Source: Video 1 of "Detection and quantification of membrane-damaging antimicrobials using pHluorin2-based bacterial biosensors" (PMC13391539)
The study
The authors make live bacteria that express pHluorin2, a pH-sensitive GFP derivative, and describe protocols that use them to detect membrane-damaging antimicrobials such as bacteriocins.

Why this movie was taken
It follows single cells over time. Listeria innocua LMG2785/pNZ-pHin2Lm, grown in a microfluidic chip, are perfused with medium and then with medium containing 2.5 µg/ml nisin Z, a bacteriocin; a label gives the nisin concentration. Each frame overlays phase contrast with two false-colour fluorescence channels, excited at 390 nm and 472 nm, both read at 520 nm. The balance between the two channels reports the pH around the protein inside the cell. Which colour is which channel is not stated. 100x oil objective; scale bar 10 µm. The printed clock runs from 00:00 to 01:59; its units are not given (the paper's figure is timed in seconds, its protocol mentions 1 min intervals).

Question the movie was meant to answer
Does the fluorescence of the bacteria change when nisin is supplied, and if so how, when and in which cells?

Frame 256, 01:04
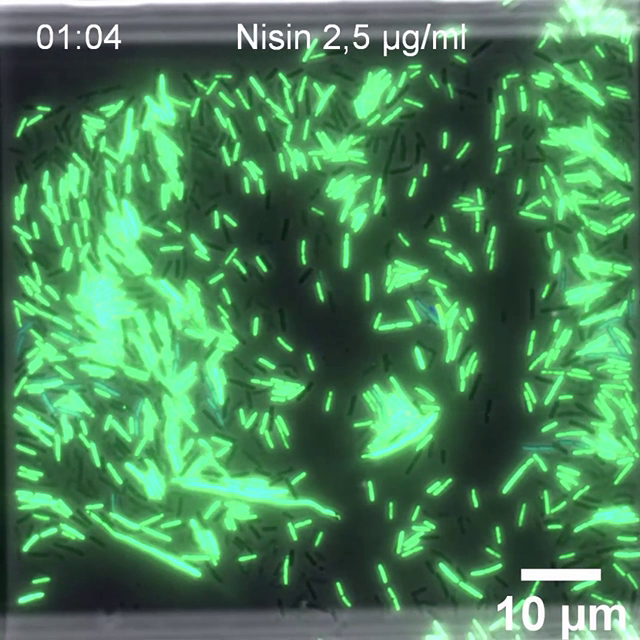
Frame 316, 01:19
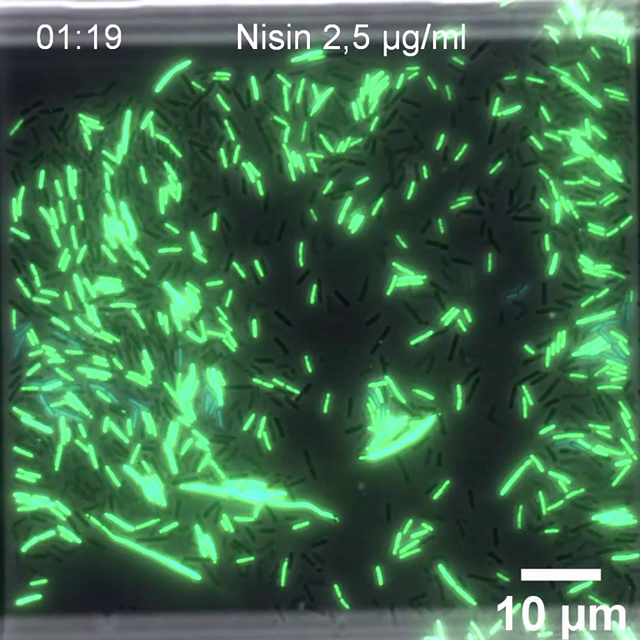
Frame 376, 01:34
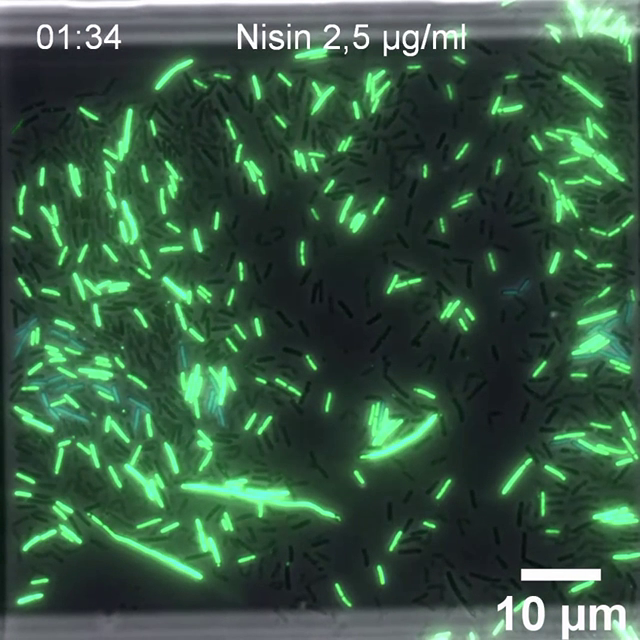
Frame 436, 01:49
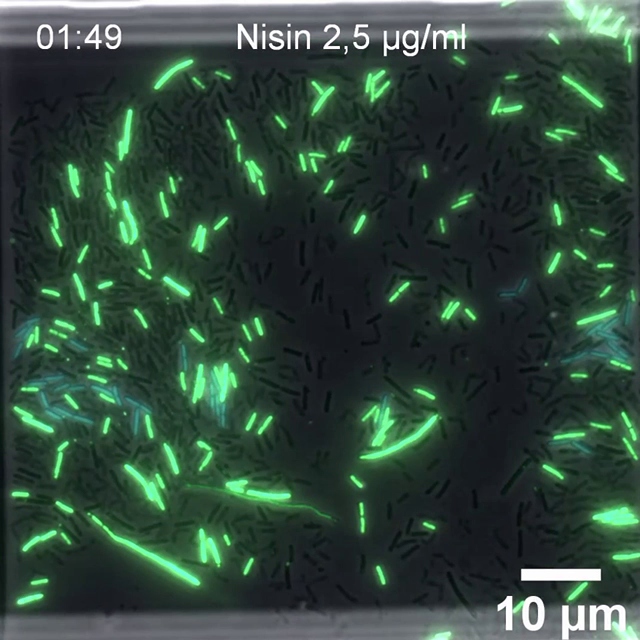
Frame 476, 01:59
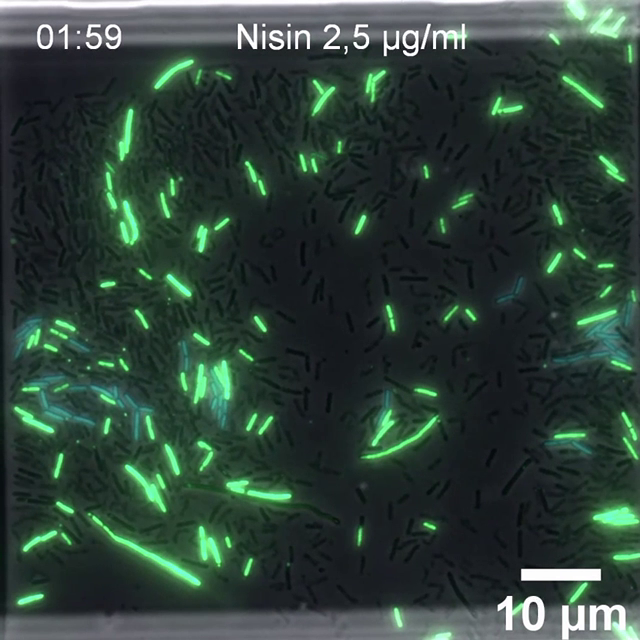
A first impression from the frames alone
Longer cells seem to lose sensor more slowly, as expected of draining through a few local defects. Seen: some short rods go from bright to dark in about one clock step. The long rod opposite is thinner and dimmer at 01:42 and dark by 01:46. The filament fades along its whole length from 01:41 to about 01:54, and the curved rod dims gradually without going dark. Inference: if each cell opens one or a few sensor-sized defects, emptying time should rise with cell volume. Uniform quenching or bleaching gives no obvious length dependence. These long cells also look sensor-rich and display saturation hides early loss, so the trend may be partly apparent.

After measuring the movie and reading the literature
Some long bacteria empty slowly, others at once
In nisin, 3 of 7 long Listeria cells that lost their fluorescent sensor faded over three or more time steps, against 4 of 120 shorter ones, but the other 4 long cells emptied in one or two steps, so length alone does not set the pace and the cause is untested.

What could not be tested comes first. There is no second movie, no unsaturated raw data, no dye entry and no pH clamp, so leakage itself, and the number of holes, are inferred. The one check that leaves out the cells which prompted the idea goes against a simple length rule: 0 of 4 other long cells were slow.

The reader's fades are real in 3 of 3 named cells. The long rod opposite falls 106, 50, 25, 16 over steps 102-105. The upper filament's unsaturated side glow is flat to step 102 and then decays with a time constant of about 2-6 steps. The curved rod decays with 13-26 steps and is still lit at the end. A long rod at lower left stays constant, so bleaching, focus and display changes are unlikely. Slow loss appears in halo, blue channel and tail, so clipping did not create it.

Shorter cells are mostly abrupt: 108 of 120 go dark in one step, 8 take two and only 4 take three or more. Dark ghosts usually stay behind, so most cells were emptied or quenched rather than moved.

Among long cells judged to be single, 3 of 7 took three steps or more. Against 4 of 120 shorter ones this gives p=0.0033, which speaks for a link with length, but the three cells suggested the test. The other four, about 37-59 px, went dark in one or two steps; one lies in the same fan as the curved rod. The filament is about as long as the curved rod or longer, yet several-fold faster. Four cells of 12-23 px fade over three to four steps. Below 40 px there is no length trend, though that test had only about 23% power. Wide, sensor-rich shorter cells were not slow (0 of 21 at three steps), so brightness is not an obvious explanation.

The best reading, by inference, is that envelopes fail at different times and to different extents; breach size mainly sets the pace, and volume may add to it when the breach is small. Length is neither necessary nor sufficient in this movie.

The source paper describes the early colour switch; its only figure of this experiment, Figure 4, ends at clock 00:25, and the supplement is silent. The nearest paper opened found GFP 'leakers' and 'bursters' among shocked E. coli and excluded filaments. What is left as new is the same kind of variety in nisin-treated Listeria, with a post hoc excess of slow loss among very long cells.

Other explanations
1. One or few similar defects, so emptying time rises with volume (the reader's reading), ~20% as main cause. For: 3/7 against 4/120, p=0.0033 post hoc; the three slowest obvious cells are long, with tau rising from 1.3 to 3-5 to 13-26 as rod, filament, curved rod. Against: 4 of 7 long cells are fast; the curved rod is slower than the equally long or longer filament; short slow cells exist; no trend in 121 shorter events (low power).
2. Saturation or sensor richness makes long cells look slow, ~10%. Against: halo, blue and tail are slow too; an exponential tail does not depend on starting amount; among shorter cells, wide ones (>=8 px, a brightness proxy) were slow at >=2 steps in 1 of 21 and at >=3 in 0 of 21; plateau against duration rho 0.04, p=0.65. Full matching on true starting intensity cannot be done here.
3. Quenching by further acidification, not loss, ~10-15%. Not excluded; one cell flashes cyan at step 92.
4. Bleaching, focus or display drift, <5%. Control rod constant.
5. Chains dimming cell by cell. True for several automatic events (356,504; 485,243; 497,117), which were not counted as long single cells; not seen in the named three.

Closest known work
Nearest: PMC3869158 (opened, passages). Single E. coli lacking mechanosensitive channels lose GFP over 10-20 s and stay phase dark, or burst, after osmotic shock; cites <6 s for most GFP to leave through a small perforation. Same: unequal loss of cytoplasmic GFP, body kept. Differs: Gram-negative, osmotic shock, filaments excluded (<5 um). Left as new: the same kind of variety in nisin-treated Listeria, with very long cells included.
PMC11199691 (opened, parts): same strain, chip and nisin; sensor-ratio heterogeneity; no loss rate or length effect in the passages read.
PMC6737244 (opened, passages): cathelicidins, leakage of contents in single cells; no length test there.
PMC8372035 (opened, passages): E. coli lysis under beta-lactam, filaments and outflow model; not sensor emptying.
PMC6168669 (opened, passages): nisin on B. subtilis spores; no such kinetics.
PMC3565739 (abstract only): theory of critical wall-hole size in Gram-positives.

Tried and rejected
The first event finder was spoiled by drift and chains; replaced. The first filament trace jumped to a bright neighbour after step ~109; redone. A leak gradient along the filament: its thin end reads darker from step ~106, but thickness and a neighbour confound it. My earlier wording that ~10% of ordinary cells fade over several steps was too strong: 12 of 120 show two or more steps, only 4 show three or more. Limits: 14 of 135 automatic events were left out of the 121 (end level >=35% of plateau, or length >=40 px); those with a high end level could hide slow cells, and not all were inspected. Very slow fades can escape the loss detector. Single-rod status of long cells is an eye judgement; (346,253) shows a constriction. No direct literature match in 9 searches.

